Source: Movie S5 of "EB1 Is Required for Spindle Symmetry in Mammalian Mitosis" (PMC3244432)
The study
The authors microinject antibodies against EB1 or APC, or a control antibody, into living NRK-52E cells (normal rat kidney epithelial cells) in prophase, before nuclear envelope breakdown. They then film the cells to test what the two proteins do in mitosis. NRK-52E cells stay fairly flat while dividing, which helps injection and imaging.

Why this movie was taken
It is the example for C-APC 28.9, a mouse monoclonal antibody against a C-terminal part of APC, one of three APC antibodies used. Companion movies show the other antibodies, including the non-specific IgG control (4 U). Single panel, grey-scale phase contrast, with no fluorescent marker shown; a red fluorescent dextran was co-injected only to confirm injection. Filming began right after injection, with one image every 30 s for up to 2 h; the file has 240 frames. No clock or scale bar is visible in the frames supplied.

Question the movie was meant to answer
How does a cell injected with this APC antibody go through mitosis, in its chromosome behaviour, cell outline and timing?

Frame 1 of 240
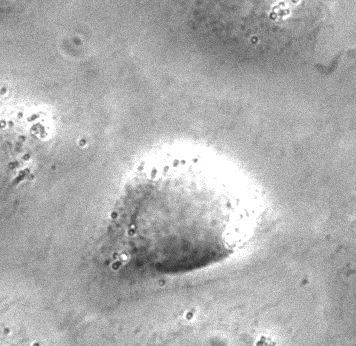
The cell at the centre is a rat kidney epithelial cell preparing to divide, injected moments ago with an antibody against a C-terminal part of APC. In a normal prophase, chromosomes condense inside an intact nucleus while duplicated centrosomes separate. Once the envelope breaks down, spindle microtubules capture kinetochores and align the chromosomes, and anaphase waits until the spindle checkpoint is satisfied. APC's C-terminal region binds microtubules and EB1, which tracks their growing plus ends, and APC has been linked in other work to kinetochore attachment and to anchoring astral microtubules. The antibody could block one of these interactions, so the test is whether chromosomes still align and separate on time and whether the cell keeps a normal outline.

At present the cell is thicker than its flat neighbours, judging by its strong phase halo, which fits early mitotic rounding, although recovery from injection could add to it. Vesicles or other dense organelles lie around the periphery, leaving a broad, mottled central area that is probably the nucleus with condensing chromatin. Neither a sharp nuclear border nor individual chromosomes can be made out, and the halo hides part of the cytoplasm, so prophase rests mainly on how the cell was chosen. No metaphase plate or furrow is evident.

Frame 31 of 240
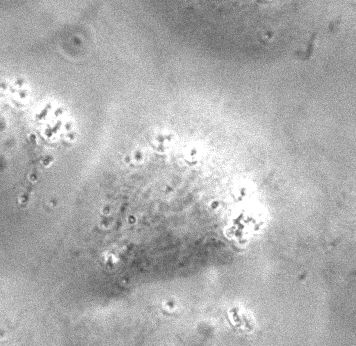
Over these 15 minutes the injected cell relaxes and spreads instead of rounding further. Its strong halo and sharp, shaded lower margin fade mostly within the first five minutes, then change slowly. This corrects my earlier leaning toward mitotic rounding: the initial thickness was probably largely a passing response to injection, such as swelling or cortical contraction, with the cell's actin cortex and adhesions then recovering. A small focus drift could exaggerate the fading, but the lower margin also loses its taut curve.

The peripheral vesicles gather into tighter clusters while the broad centre stays largely free of them. Uninjected neighbours carry similar clusters, so this need not reflect APC inhibition. Short dark streaks become clearer in the centre late on, possibly condensed chromosomes, though mitochondria could look alike. I cannot time nuclear envelope breakdown. No metaphase plate or separation is visible, but without that starting point it is too early to call a delay.

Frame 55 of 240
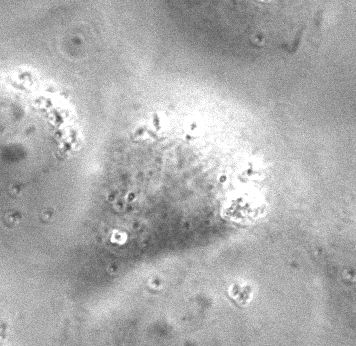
The injected cell holds a mitosis-like state without forming a detectable metaphase plate over these 12 minutes. Its vesicle-poor centre stays mottled, and the short streaks seen earlier blur into fine granules that never line up or part, so my reading of them as chromosomes gains no support. The neighbours beside and below show dark, compact bodies, probably nucleoli, within clear interphase nuclei. The injected cell shows none, as expected once nucleoli disassemble in late prophase, though its thickness could hide them.

The relaxation has stopped and partly reversed: the halo brightens gradually and the lower margin draws inward, becoming straighter and more sharply bordered. The cortex is probably regaining tension, perhaps as delayed mitotic rounding, but the neighbour below shifts the same way, so pushing within the sheet or stage drift may contribute. Vesicles keep nearly the same arrangement as the cell shifts. Without a visible envelope breakdown, I cannot attribute the missing plate to APC inhibition.

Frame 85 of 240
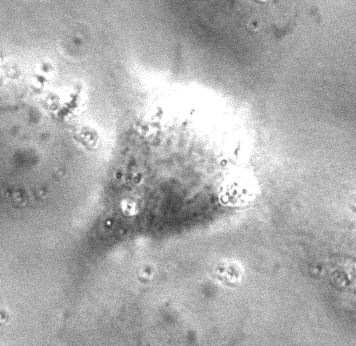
The injected cell is now contracting and thickening, most clearly in the second half of these 15 minutes. Its halo intensifies, its peripheral vesicles move closer together, and its lower edge narrows into a tapered tail while a pointed projection remains at the upper corner. These tips are probably adhesion sites holding on as actomyosin tension pulls the rest of the cell inward. The neighbours to the left and below shift toward it, as if following its retreating edge; this differing motion argues against my stage-drift explanation.

Delayed mitotic rounding would fit, but the uneven outline also allows contraction from stress or injection damage.

A diffuse dark patch with faint streaks develops in the lower centre. Condensed chromosomes beginning to gather could cause it, but so could thicker cytoplasm, and it has no distinct plate-like edges. No chromosome separation or furrow is visible about 42 minutes into filming. Without a control or a visible envelope breakdown, neither the contraction nor a delay can be assigned to APC inhibition.

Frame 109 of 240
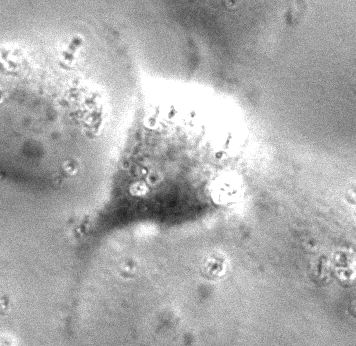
The injected cell keeps contracting, slowly and without any abrupt step, and it is being pulled into a triangle instead of rounding up. Its lower margin bows inward between the thinning tail and the dense vesicle cluster at the opposite side, while the upper corner sharpens to a point. Edges that curve inward between fixed tips suggest actomyosin tension working against persistent anchors. Neighbours may supply some of them: in other work, mitotic cells weaken their grip on the matrix but strengthen adhesion to adjacent cells (PMC10104879). Two control-injected cells in the companion movies also contract into cornered, tethered shapes, so this outline is compatible with mitotic contraction in this flat cell type, though stress or injection damage remain possible.

The dark patch I considered as gathering chromosomes now spreads as a band along the inward-curving margin and into the base of the tail, so it is more likely thickened cytoplasm and edge shading in phase contrast. The vesicles crowd closer together as the cell narrows. About 54 minutes into filming, no plate, chromosome separation or furrow can be made out, but the thickening cell could conceal chromosomes, so mitotic arrest is not established.

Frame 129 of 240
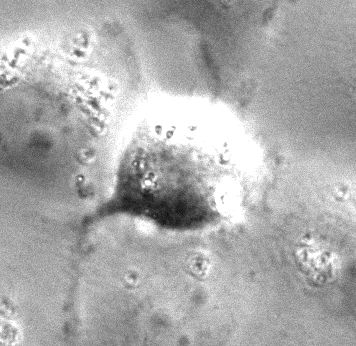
The injected cell is starting to round up, as its cortex now overcomes the adhesions that had been stretching it into a triangle. The pointed upper corner gradually withdraws into a smooth dome, and the lower margin changes from curving inward to bulging outward, while the broad tail narrows steadily to a thin stalk, probably a retraction fibre still anchored to the substrate or a neighbour. An outward bulge suggests internal pressure is acting along with actomyosin tension, as in mitotic rounding in other cells.

This strengthens mitotic rounding as the explanation for the long contraction. Stress-induced retraction remains open, although the smooth edge shows no blebbing of the kind typical of apoptosis. The dark lower region still looks like thick cytoplasm and phase shading. At about 64 minutes, no plate, chromosome separation or furrow is discernible, so the shape change alone cannot establish mitotic stage or an effect on APC.

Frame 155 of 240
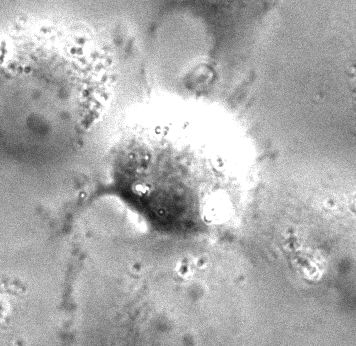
The injected cell is probably passing through a loose metaphase and, at the very end, starting anaphase. From about 70 minutes a broad, irregular dark band stands above the dense lower cytoplasm, between the two vesicle groups, where chromosomes gathered near the spindle equator would be expected. In the last two minutes, up to about 77, pale streaks break the band up. Thick cytoplasm could make a similar band, and its uneven edges would fit imperfect alignment, but phase contrast cannot resolve single chromosomes here.

The outline has stalled partway through rounding: the cell stays thick and domed, held by one tether, instead of completing a sphere. The stalk thins further over the first half of these 13 minutes and then persists, so its anchor probably resists what remains of the cortical tension. The lower margin straightens obliquely beside the stalk and loses its outward bulge, perhaps because the neighbour below presses into that space. Fine streaks around the opposite side are probably retraction fibres, though they could be folds in neighbouring cells. The peripheral vesicle cluster becomes a compact, phase-bright body, perhaps vesicles crowded together or a swollen vacuole. No widespread blebbing or fragmentation suggests apoptosis, and no furrow is present.

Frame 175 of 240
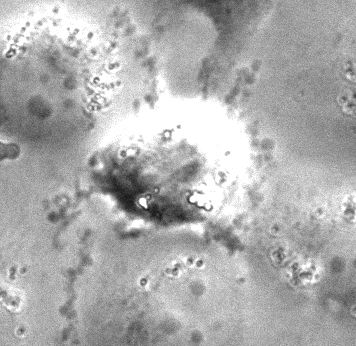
The injected cell is probably in anaphase: a pale round zone opens where the dark band stood and widens steadily, as it would if the chromosomes were parting and leaving the organelle-poor spindle midzone between them. It is first distinct at about 78 minutes and clearly bounded by 82. A dark crescent on the side toward the vesicle cluster condenses into a short oblique bar, probably one of the two chromosome groups seen edge-on. The partner group would lie in the dark mass on the stalk side, whose inner edge sends short projections into the pale zone, perhaps trailing chromosome arms, but dense cytoplasm hides it. In the control-antibody cell anaphase looks alike, with two clear bars flanking a pale zone; that zone opened at about 46 minutes of filming. Lagging chromosomes cannot be judged here.

The cell also lengthens, with its edge beside the stalk advancing over the base of the tether, as anaphase elongation would produce, while a fine upper spike and a dark foot at the opposite lower corner appear. Small beads multiply around the margin; they could be early blebs or fragmenting retraction fibres. The bright body resolves into separate granules, favouring clustered vesicles over the swollen vacuole I considered. No furrow has formed by about 87 minutes.

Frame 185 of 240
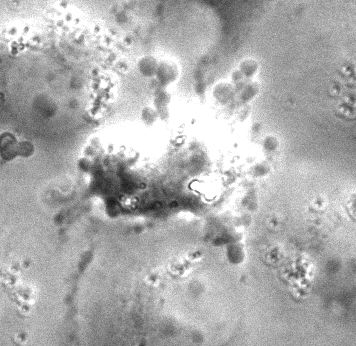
The injected cell moves into late anaphase and is now blebbing vigorously, with its membrane probably lifting off a contractile actin cortex wherever the two separate under pressure. The beaded margin I noted last time changes shape within a minute and, near the end, swells into clusters of rounded bulges beyond the upper edge, with others along the flank and at the lower foot. This favours blebs over fragmenting retraction fibres, although the clusters may be growing along fibres still anchored there. Dividing HeLa cells also bleb in anaphase, mainly at the poles (PMC8065111), but here the bulges are widespread and the control-antibody cell shows none, so stress or a disturbed cortex remains possible.

A shallow notch gradually develops in the upper edge from about 90 minutes, roughly 11 minutes after the pale zone opened, and it lies between the dark mass on the stalk side and the dark bar, where a furrow should form between separating chromosomes. No opposing notch is clear yet. The bar loses its slender oblique form and becomes a broader, more upright patch on the vesicle-cluster side; a chromosome group turning or spreading would look like this, though focus could contribute. By about 92 minutes death is unlikely, but no effect can be assigned to APC inhibition.

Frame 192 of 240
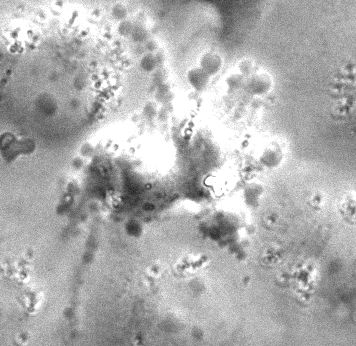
The injected cell is in cytokinesis. The shallow notch I described deepens over these 3.5 minutes into a broad cleft, and from about halfway the opposite margin arches inward too, leaving two lobes joined by a narrower bridge. That supplies the opposing indentation missing last time and favours a contractile actomyosin ring over a random cortical pinch. The ingression is lopsided, deeper on the upper side, but the control-antibody cell also furrows mainly from one side, so this need not reflect APC inhibition.

Blebs on the outer flanks swell, vanish and reappear between successive 30-second frames. In other dividing cells, polar blebbing releases pressure while the equator constricts; here it is unusually widespread, so some injection damage remains possible.

The cleft passes between the two dark masses that parted earlier, so each lobe probably receives a chromosome group, although only a soft dark patch remains in the lobe beside the vesicle cluster and the other is hidden. Furrowing about 95 minutes after a prophase injection shows that mitosis is not permanently blocked. It does not show a delay, because control-injected cells in the companion movies furrow at roughly 52 and 77 minutes, depending partly on how far into prophase they were.

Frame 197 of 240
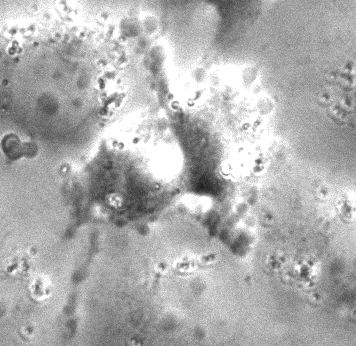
The injected cell continues cytokinesis, its furrow now pinching the two lobes down to a narrow bridge. Over these 2.5 minutes the bridge thins steadily to roughly half its earlier width as the margin draws in from both sides. This steady, two-sided narrowing strengthens the case for an actomyosin ring, since random blebs come and go within a frame or two. Cytoplasm still connects the lobes, so abscission has not occurred.

The lobe nearer the clustered vesicles elongates along the cleft, and its upper end joins a tapered process that alternates between beaded and continuous. Cytoplasm is probably pushing along a surviving retraction fibre, perhaps the start of respreading. Blebs still turn over rapidly, though the large ones on the outer flanks are fewer at the end.

This lobe darkens near the bridge, but thick cytoplasm could explain that as well as chromatin. At about 98 minutes, I can therefore follow division of the cell body, but not whether the chromosomes segregated properly.

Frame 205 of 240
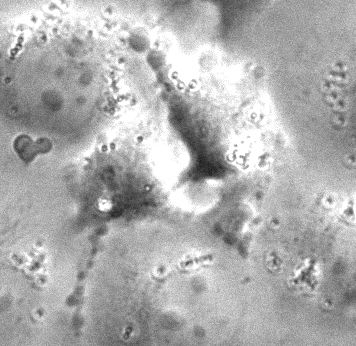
The injected cell is finishing furrow ingression: the bridge between the two lobes thins over these 4 minutes to a faint strand. It narrows gradually, as expected if a contractile ring is closing around the remaining midzone microtubules. Bright halos from both sides nearly meet over it, so I cannot tell whether the strand is still intact, and abscission, which usually comes much later, cannot be claimed.

Cortical activity is easing unevenly. By the end the lobe on the stalk side has fewer large blebs and a softer, less contrasted margin, probably an early sign of flattening, while blebs still come and go along the upper process and the lower foot. The stalk carries a row of beads whose sizes change between frames, as thin membrane tubes often do when tension or their cytoskeletal support changes.

The other lobe keeps its dark base beside the bridge. Chromatin left near the cleft is possible, but so is thick cytoplasm; no daughter nuclei are visible. At about 102 minutes, cytokinesis is well supported, whereas accurate chromosome segregation is not.

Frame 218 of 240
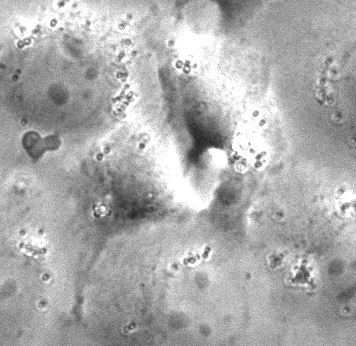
The two daughters are now respreading, as they normally do once the mitotic cortex relaxes and substrate adhesion returns. The lobe beside the clustered vesicles advances a thin, pale sheet into the cleft from about two minutes on, probably a lamella driven by actin polymerization, and its edge is darker and perhaps ruffled by the end. The other lobe loses contrast gradually, as a flattening cell would.

Blebbing subsides over the same 6.5 minutes: the beaded upper process fades, and the foot's bulges, still turning over midway, settle into a smoother patch. This recovery argues against apoptosis. The stalk smooths from a row of beads into a thin continuous thread, so the beading was reversible.

The halo still covers the bridge, leaving abscission unresolved. The dark base shrinks to a compact wedge as cytoplasm spreads away, which suits thick cytoplasm but could hide chromatin. At about 108 minutes no daughter nuclei are distinguishable, so whether the parted chromosomes were shared accurately remains untested.

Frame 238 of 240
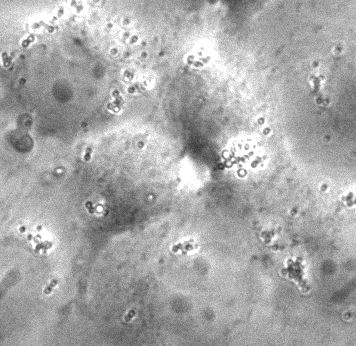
The two daughters continue to flatten and close the cleft between them over these 10 minutes, probably as cortical tension falls and spreading edges regain adhesion. The bright gap shrinks steadily to a small patch, while the halo around both daughters dims. Late on, the vesicle cluster opens from a glaring mass into separate granules, as expected where the cytoplasm thins. The stalk fades until it is barely traceable, so it has probably been reabsorbed or has flattened into the sheet.

The dark wedge beside the cleft pales and blurs, mostly in the second half. This favours thick cytoplasm over a mass of condensed chromatin, although chromatin decondensing in a re-forming nucleus could also fade.

The daughter on the stalk side develops a broad, pale area with few granules that could be a re-forming nucleus or simply thin cytoplasm; neither daughter shows a clear nuclear border or nucleoli like the neighbours', and the remaining glare hides any midbody. At about 119 minutes, the injected cell has divided its body and respread without further blebbing, so a permanent mitotic block is ruled out for this cell. Equal segregation, abscission and an APC-specific effect remain unresolved.

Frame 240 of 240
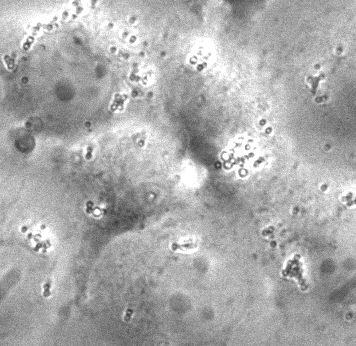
The daughters are still slowly closing the cleft as the movie ends: over this last minute the bright gap loses its pointed upper end and becomes slightly smaller and rounder. Spreading edges are probably still filling it, as before, with no renewed contraction or blebbing. Vesicles in the daughters and neighbours shift and turn within their clusters between 30-second frames, through Brownian jostling or short motor-driven moves along microtubules, so the cytoplasm remains active while the cell outlines barely change.

At about two hours, neither daughter shows a clear nucleus or nucleoli, and the remaining glare covers any midbody. The cell therefore went through a probable loose metaphase, a probable anaphase beginning at about 77–78 minutes, heavy blebbing and most or all of furrowing. Compared with control-injected cells, the blebbing stands out most. The chromosomes parted later than in the control-antibody cell, but injections catch cells at different points of prophase, and another control furrowed at about 77 minutes, so a delay caused by APC inhibition is possible but not shown. How accurately the chromosomes segregated was never resolved.

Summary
A dividing epithelial cell normally loosens its adhesions, contracts under actomyosin tension, aligns and separates its chromosomes, then furrows and respreads. Microtubules position both the chromosomes and the furrow. APC's C-terminal region binds microtubules and EB1, so antibody binding could disturb either step.

Here the injected cell first relaxed, probably recovering from injection, then contracted gradually from about 15 minutes and more strongly after 35. Persistent anchors drew it into a triangle by 54 minutes, and it formed a tethered, half-rounded dome by 64–77 minutes. A loose dark band, probably the metaphase chromosomes, stood in the cell from about 70 minutes. At about 77–78 minutes it gave way to a widening pale zone between two dark masses, which is how anaphase looks in the control cell. One mass sharpened into a bar by about 84–87 minutes. Small beads around the margin became vigorous blebs by 92, a notch began at about 90, and a lopsided furrow was clear by 95. The bridge narrowed to a faint strand by 102 minutes. Blebbing then subsided and two daughters flattened until the end, at about 119.5 minutes. This recovery makes apoptosis unlikely, but nuclear re-formation and abscission were not visible.

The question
The movie answers much of it. Cell outline is clearest: the cell contracts irregularly (frames 55–155), blebs heavily (175–205), furrows (182–205) and respreads (205–240). Two control-injected cells also contract into tethered shapes, and the control-antibody cell furrows mainly from one side, so blebbing, which it does not show, is the main difference. Chromosome behaviour is partly answered: a loose band (about 140–152) and its separation (about 155–175) are probable, but single chromosomes, laggards and the second group are hidden. The antibody did not permanently block division of this cell. Timing is partial: anaphase began at about 77–78 minutes of filming, against about 46 in the control-antibody cell, but the other control furrowed at about 77 minutes after a long prophase. Envelope breakdown was not seen here, so a mitotic delay is not established, and single cells cannot assign it to APC inhibition.

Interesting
First, beads appeared around the margin as the chromosomes parted, grew into widespread blebs before the furrow was clear, and subsided as the daughters respread. Another cell injected with an APC antibody blebs too, whereas the control-antibody cell does not. Cortical tension may have risen beyond what membrane–cortex attachment could hold. The sequence is clear; the mechanism is a guess. Labelled myosin II, ezrin and histone H2B would time it against chromosome separation, and mild myosin inhibition should reduce it.

Second, the furrow notch appeared about 11 minutes after the chromosomes began to part, against about 4 minutes in the control-antibody cell. Weaker or later microtubule signals to the cortex could cause this, but so could blebbing that dissipates tension, or ordinary variation. I am moderately sure of the interval, not of its cause. Filming tubulin and active RhoA in many APC- and control-injected cells would test it.

Third, the band before anaphase looked loose and uneven. In other work, loss of APC reduces tension on metaphase kinetochores (PMC3374815), which could loosen alignment. Dense cytoplasm and the oblique view could also blur it, so confidence is low. Labelled H2B and a kinetochore marker would measure plate width and stretch directly.

